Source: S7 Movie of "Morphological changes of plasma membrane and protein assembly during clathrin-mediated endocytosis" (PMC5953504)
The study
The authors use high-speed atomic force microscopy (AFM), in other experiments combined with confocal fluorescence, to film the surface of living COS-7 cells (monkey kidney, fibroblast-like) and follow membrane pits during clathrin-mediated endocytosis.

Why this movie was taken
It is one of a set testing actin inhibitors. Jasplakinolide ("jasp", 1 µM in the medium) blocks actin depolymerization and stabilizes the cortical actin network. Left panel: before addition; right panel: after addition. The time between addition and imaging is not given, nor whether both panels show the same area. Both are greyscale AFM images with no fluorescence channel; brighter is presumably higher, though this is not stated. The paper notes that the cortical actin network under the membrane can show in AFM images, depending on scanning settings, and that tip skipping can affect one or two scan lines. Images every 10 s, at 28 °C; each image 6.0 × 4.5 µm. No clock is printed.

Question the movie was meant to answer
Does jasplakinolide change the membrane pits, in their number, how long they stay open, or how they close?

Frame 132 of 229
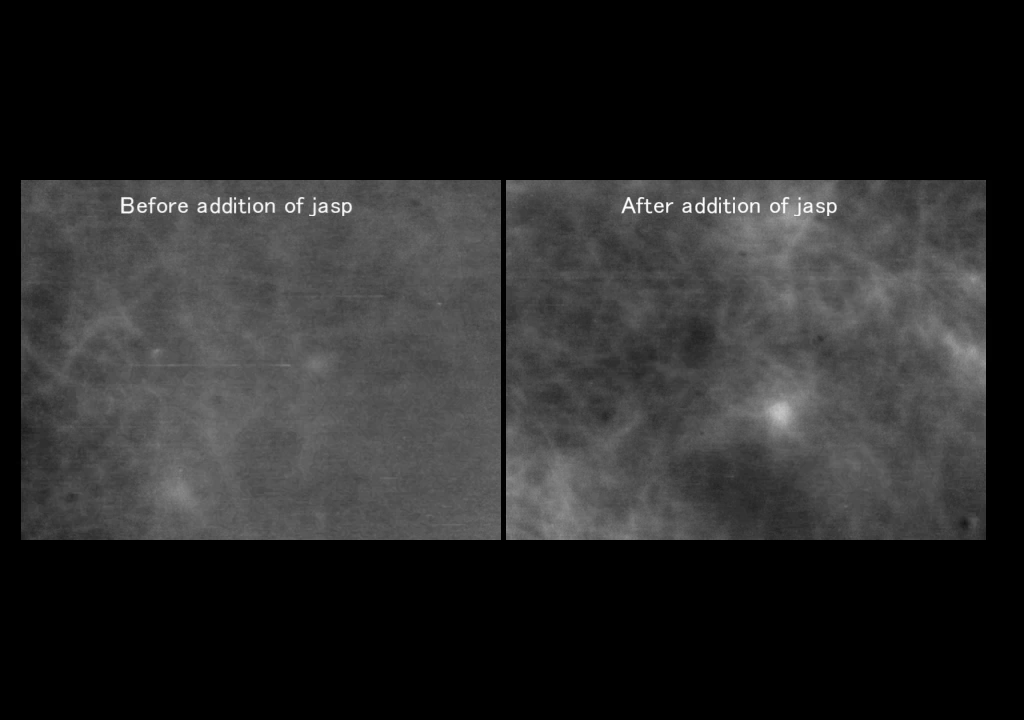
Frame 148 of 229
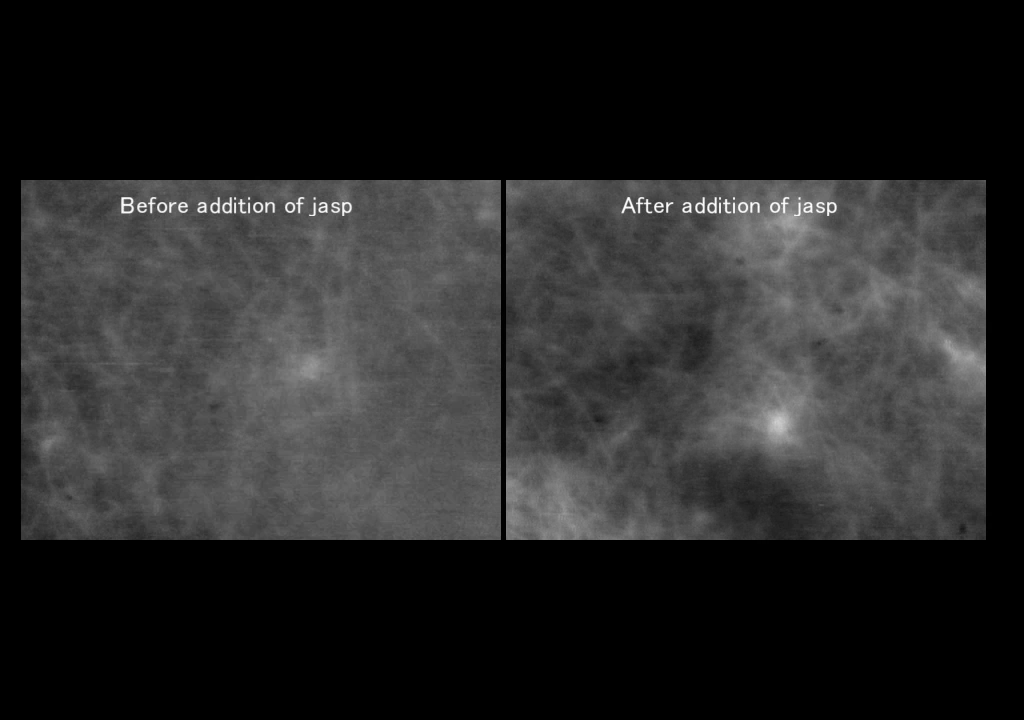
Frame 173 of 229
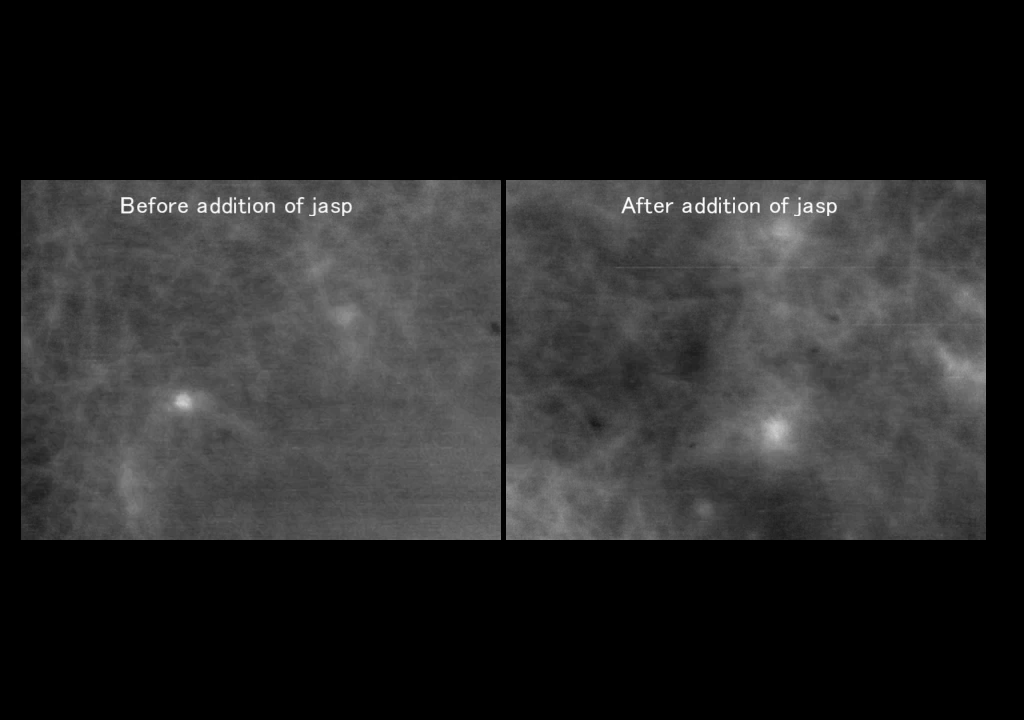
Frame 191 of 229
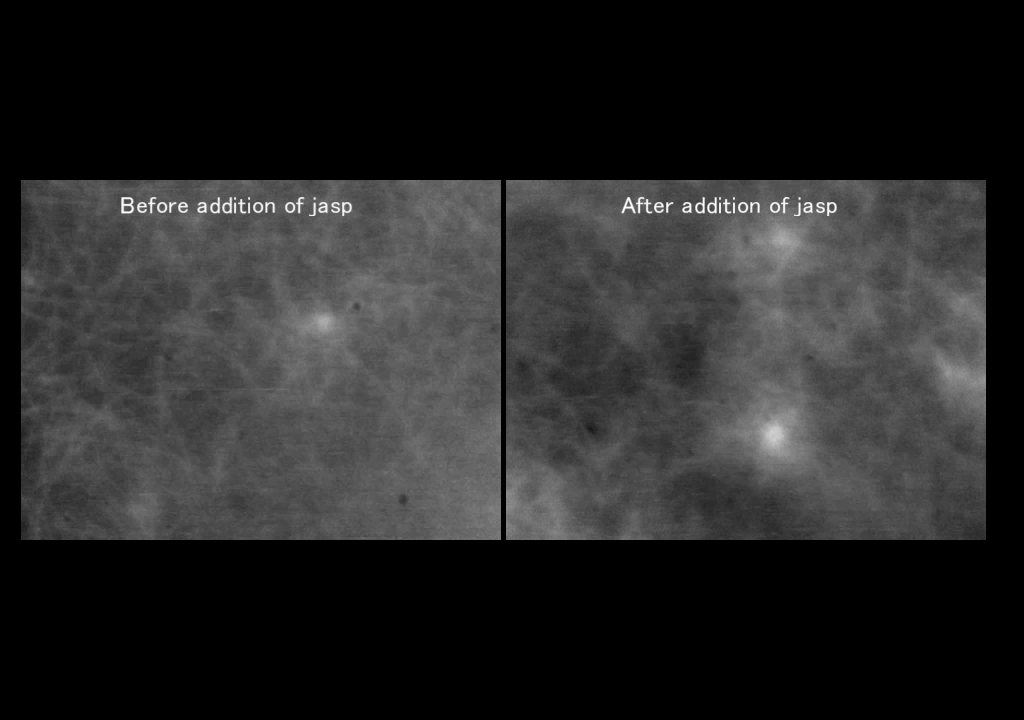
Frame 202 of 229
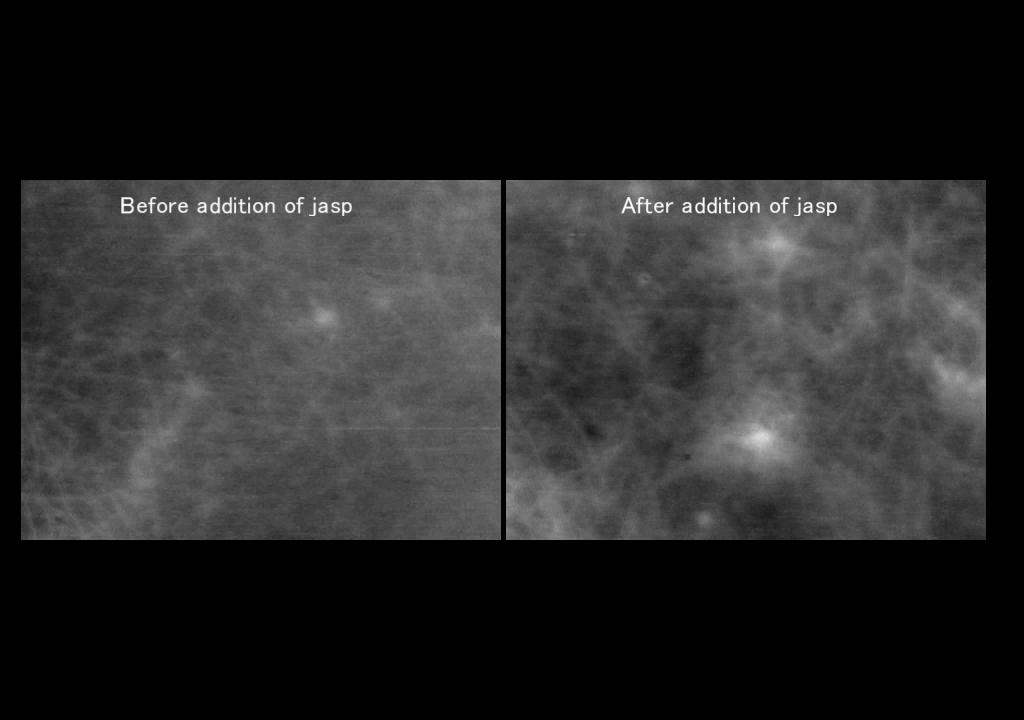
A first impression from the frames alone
A pit-covering swelling appears to grow into a small aster instead of subsiding. Seen: a pit distinct at 1,640-1,680 s is covered at 1,690 s by a bright mound. It brightens by frame 173 into one of the brightest features of the untreated panel, with long arms, shifts about 0.2 µm and disperses by about 1,780 s, leaving no opening. Ordinary swellings in this movie subside within about 10-40 s. Established: closure bulges in COS-7 cells depend on N-WASP and Arp2/3. Inference: endocytic actin assembly may occasionally nucleate a larger cortical node, or a migrating node may have arrived and covered the pit.

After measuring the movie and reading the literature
A long pit-closing bump, not a proven aster
In an untreated monkey kidney cell one membrane pit is covered by a bump that starts on the pit, shifts about a quarter of a micrometre sideways and lasts about 90 seconds; among 12 closures measured it stayed near full height longest, but its brightness, width and shift are ordinary and it is not shown to become a star-shaped actin structure.

No actin or clathrin label exists in this movie, so the proposed mechanism, endocytic actin seeding a cortical node, cannot be tested here. The labelled movie (S9) could not be scored because of standing nodes and debris. The one shape test available, for radiating arms, came out against the claim.

What is seen is one closure. A pit open in frames 165-169 is replaced at frame 170 by a mound 62 nm from it. The mound peaks at frame 174 as the brightest local feature in the panel, shifts about 0.24 µm and is gone by frame 179 without reopening. Drift does not explain the shift.

The source paper calls such bumps capping, finds them in about 55% of closures and ties them to an actin burst. I measured 12 hand-picked closures from four movies in the same way. This event is brightest, 99 grey against 94 and 89 for the next two. Its width matches theirs. Its slide while above half peak is third of 12. Only duration stands out: 6 frames above half peak, against 1-5 for the other 11. Above a fixed threshold it is second, 9 frames against 12 for a bump that merges with a node. The comparison set favours bright bumps and is small.

The arms decide the aster reading. A radial score looked significant against random points, but a smooth round mound produces such a score by itself. With 250 pasted control mounds per frame, none of the 7 event frames passes 5%. The test is weak, since a known node passes in only 1 of 3 frames; arms are undemonstrated rather than excluded. Network contrast also sharpened across the field then, as scan amplitude can cause (S4 Fig).

A node drifting onto the pit is rejected: nothing comparable was nearby. A small dot 0.45 µm to the left was there from frame 164. Two fixed mounds 0.2 µm apart fit slightly better than one moving mound, by 9% in residual, which speaks against a simple sliding cap; but neither centre is on the dot, and a lopsided single mound would fit the same way. I leave a second swelling at about 30%.

The nearest paper, PMC10393992, reports one-sided, longer-lasting bulges in COS-7 cells needing N-WASP and Arp2/3. Off-centre Arp2/3 at pits is known too (PMC9217951). What is left as new is one long bump. I judge it a known capping event at the end of its range, about 60%.

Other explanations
1) Two swellings in series: capping, then a second one beside it. For: two fixed mounds fit f170-177 with 9% lower residual than one moving mound (1.35 against 1.49 million, similar parameter count), mostly at f173-175; amplitude passes from the pit side (35, 58, 49, 32, 22...) to the other (9, 14, 36, 91, 103...). It would explain the long life and the slide. Against: the fitted centres are (175,218) and (158,221), only 0.2 µm apart and not on the dot at (147,224); one lopsided mound would also favour two Gaussians; the one-mound fit is slightly better at f170, 176 and 177. S7 f126 also shows two lobes. About 30%.
2) A node migrated onto the pit. Against: nothing above 21 grey nearby before f170 and the dot stays separate. About 3%.
3) Endocytic actin seeded a larger aster. Against: ordinary width, arms fail the smooth-mound control at 7 of 7 frames (weak test), no node left after f179. About 5%.
4) Imaging artefact. Tip skip lines at f164 only; S4 Fig shows that amplitude changes sharpen the network. Contrast rose about 1.6-fold while the bump rose from 19 to 100. Contributory at most; about 2%.

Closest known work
Nearest: PMC10393992 (passages opened): COS-7 HS-AFM, about 70% of closures by a one-sided bulge that is higher and longer-lasting than symmetric ones and needs N-WASP/Arp2/3. Same class. Left as new: at most a single bump of about 90 s.
PMC5953504 (source, opened): same capping; does not single out long ones in the passages read.
PMC9217951 (passages opened): Arp2/3 about 150 nm off coat and neck at scission, similar in size to the off-centre position here; fluorescence, iPSCs.
PMC5316839 (passages opened): Arp2/3-driven asters in HeLa cortex; no endocytic origin in passages read.
PMC5708734 (passages opened): moving Arp2/3-dependent cortical actin nodes; no clathrin link seen.
PMC4358339 (not opened, abstract opening only): coated vesicles nucleate actin comets in OCRL-deficient cells; a lead only.

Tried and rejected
Identical repeated frames: none. Drift as cause of the slide: rejected. Node migrating onto the pit: rejected. Arms: first test positive; small control left f173 standing out, 0 of 19 injections; with 250 injections f173 is 6% and no frame passes 5%. My earlier statement that this slide is the largest was wrong: third of 12. My earlier argument that the peak moves continuously and so excludes two swellings is weakened by the two-mound fit. First closure survey gave no output, rewritten. The automatic survey lists 106 candidates, many false (network gaps, standing nodes), so only closures viewed by eye were compared; they were hand-picked from the brighter ones, not a random sample. Jasplakinolide panel not compared: standing nodes dominate its list.

